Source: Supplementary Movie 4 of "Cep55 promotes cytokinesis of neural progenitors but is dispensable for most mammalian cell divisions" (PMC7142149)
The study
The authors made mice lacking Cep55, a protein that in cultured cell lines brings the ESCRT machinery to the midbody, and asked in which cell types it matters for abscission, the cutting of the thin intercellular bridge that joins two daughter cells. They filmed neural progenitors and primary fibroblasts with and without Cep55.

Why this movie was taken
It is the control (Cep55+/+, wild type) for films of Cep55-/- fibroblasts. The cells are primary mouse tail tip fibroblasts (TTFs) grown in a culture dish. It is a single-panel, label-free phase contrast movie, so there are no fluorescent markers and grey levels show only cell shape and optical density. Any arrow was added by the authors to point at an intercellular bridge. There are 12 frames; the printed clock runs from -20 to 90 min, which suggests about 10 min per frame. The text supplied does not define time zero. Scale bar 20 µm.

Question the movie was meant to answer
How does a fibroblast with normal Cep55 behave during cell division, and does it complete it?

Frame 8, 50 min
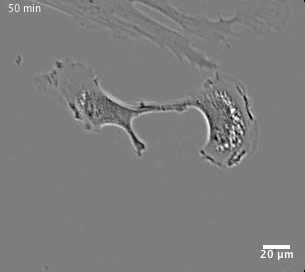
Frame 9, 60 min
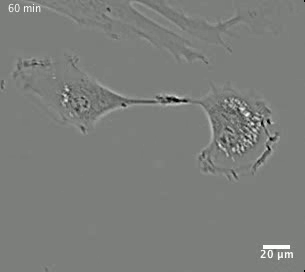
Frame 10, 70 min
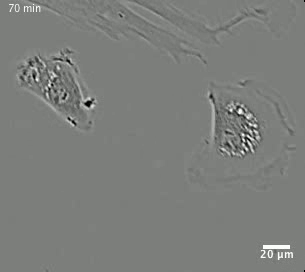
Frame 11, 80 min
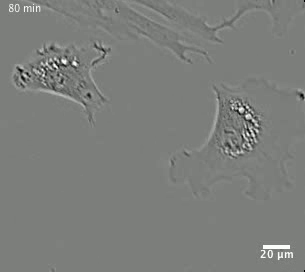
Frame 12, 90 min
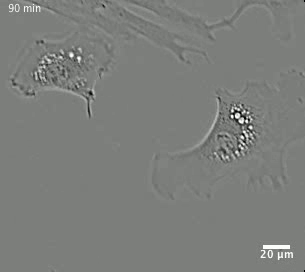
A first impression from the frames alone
Losing the link is followed by strongly one-sided recoil, collapse of the far front, and re-protrusion on the recently retracted side. Seen: between 60 and 70 min the clumped link vanishes. If its clump became the knob on the formerly rounded daughter, that material moved roughly 60 µm in at most 10 min, while the sister's corner shifted by well under 10 µm. The recoiling daughter shortens and its front, on the opposite side of the cell, crumples into ruffles. By 80 min it pushes out a new ruffled arm. Established: rear release in migrating fibroblasts often promotes front protrusion, so a collapsing front is not the simplest expectation. Inference: the link was a tensed, load-bearing tether up to loss, and its tension helped polarise this daughter outward. Its loss may act as a cell-wide mechanical signal at G1 onset. At 10 min sampling, front collapse could have started before link loss, so cause is unproven.

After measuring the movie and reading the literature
One daughter snaps back when the bridge parts
When the thin bridge between two newly divided mouse fibroblasts disappears, one daughter shortens and its outer edge becomes ruffled without clearly retreating; a rise this strong was seen in only 1 of 12 daughters measured, and a similar rise occurred in another cell whose bridge was still intact.

Three decisive tests are missing: measured tension, imaging fast enough to order the events, and a second wild-type division. A control that could be run counted against a special front response.

After mitosis, fibroblast daughters spread, crawl apart and stretch the bridge between them. Here the bridge is straight and clumped at 60 min and gone at 70 min. The left daughter lost about 20% of its area, mostly on the bridge side; neighbouring tips barely moved, so drift is not the cause. If the bridge clump became this daughter's knob it travelled about 64 µm; a nub nearer the cell would give about 26 µm.

The far front did not collapse. Its outermost point moved about 4 µm and returned. It stopped advancing and became ruffled: far-rim contrast rose about 2.3-fold, 1.7 to 3.0 depending on settings. The new arm grew from an already ruffled corner, roughly 40° off the bridge axis and beside a neighbour.

The sister lost the same bridge and did the opposite: it grew 45% and its ruffled rim became smooth.

Measured the same way, six bridge losses give 12 daughters. Far-rim contrast doubled in 1 of 12, rose at least 1.5-fold in 2 of 12, and fell in 7 of 12 at every setting. The second case, Movie 5's lower daughter, is a partial repeat, but the image border cuts it. One daughter in Movie 12 rose about twofold while its bridge was intact. Ruffling of this size can therefore arise without bridge loss. The three daughters that shrank all became rougher, which fits slackening after recoil, but this pattern was noticed afterwards, rests on hand-drawn outlines and mutant cells, and weakens at a stricter threshold.

Elastic shortening after loss of a stretched bridge is the likely cause of the recoil; whether it caused the ruffling is close to even against ordinary ruffling. A polarity cue or G1 signal is untested and unlikely.

Recoil of cut bridges and fibroblast traction are established, as is traction-driven separation. The source paper prints this cell in Fig. 5i as 'Separated' and plots outcomes and timing in Fig. 5j, Fig. 7 and Supplementary Figs 11 and 12, not recoil or front behaviour. Fig. 5i labels the matching late frames 10 min earlier than the movie. What is left as new is a description of one event.

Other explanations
1. Ordinary ruffling cycle of a respreading cell, coincident with recoil (about 40%). For: the sister had a dark ruffled far rim while tethered (dark fraction 0.117, 0.109, 0.115) that smoothed to 0.031 after loss; Movie 12 lower rose about 2.2-fold with the bridge intact; the left daughter's own rim was 14.4 in frame 8. Against: abrupt coincidence with shortening here, and a smaller rise in Movie 5 lower.
2. Front stalled or ruffled before the link parted (about 5%). Not excluded at 10 min. Against: strong front gain in the previous interval.
3. Link tension as polarity cue and its loss as a cell-wide signal (about 3%). For: advance stops in the same interval. Against: the sister responds oppositely; texture falls in 7 of 12 daughters.
4. Drift, splice or focus artefact (about 2%). Neighbour tips are nearly fixed in 9-10 and successive frames differ.

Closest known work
PMC9730121 (opened in passages) is nearest: review stating that fibroblast daughters pull on the substrate (Burton and Taylor 1997) and that laser-cut bridges recoil, with force about 1.4 nN (Lafaurie-Janvore 2013, as reported there). Same: tensed bridge, recoil when it parts. Differs: spontaneous loss here; front response after severing not in the passages read.
PMC5823655 (opened in passages): human fibroblasts separate by stretching and rupturing the bridge. Same: traction-driven separation. Differs: suspension-treated cells whose midbody had dissolved; no front response in the passages read.
PMC4900667 (opened in passages): membrane tension limits actin assembly in neutrophils; conceptual only.
PMC6863396, PMC10881163, PMC4766498 (listings only, not opened): rear retraction and edge dynamics.
Left as new: one description of a stalled, ruffled front and corner re-protrusion after recoil, n = 1 of 6 losses.

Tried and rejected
Went against my own first draft: I had written that the front response was absent in 5 of 5 other losses by eye; measurement shows Movie 5 lower rose 1.5-1.9-fold and three others slightly or borderline, so the claim is narrowed to 'no full sequence, and no doubling'. Went against elastic coupling: the bridge-intact rise in Movie 12 lower. Went against a specific link-loss effect: the sister and 7 of 12 falls.
Methods dropped: phase correlation over the moving neighbour gave inconsistent shifts; first segmentations merged cells. Polygon areas are approximate: Movie 5 lower is edge-cut, and Movies 6 and 11 outlines include background at the low threshold (a check overlay), so their area ratios are weak (Movie 6 second division x1.05 to x1.73). Movie 6 has half the resolution (13 px per 20 µm) and, with Movie 14, many duplicated frames (147 of 287; 198 of 278). Earlier area figures for Movies 5 and 12 (-21%, -11%) are superseded by a check (-28%, -8%); the disagreement shows the error size. Ten literature searches, no direct match (36-37 are nine of these as numbered outputs).

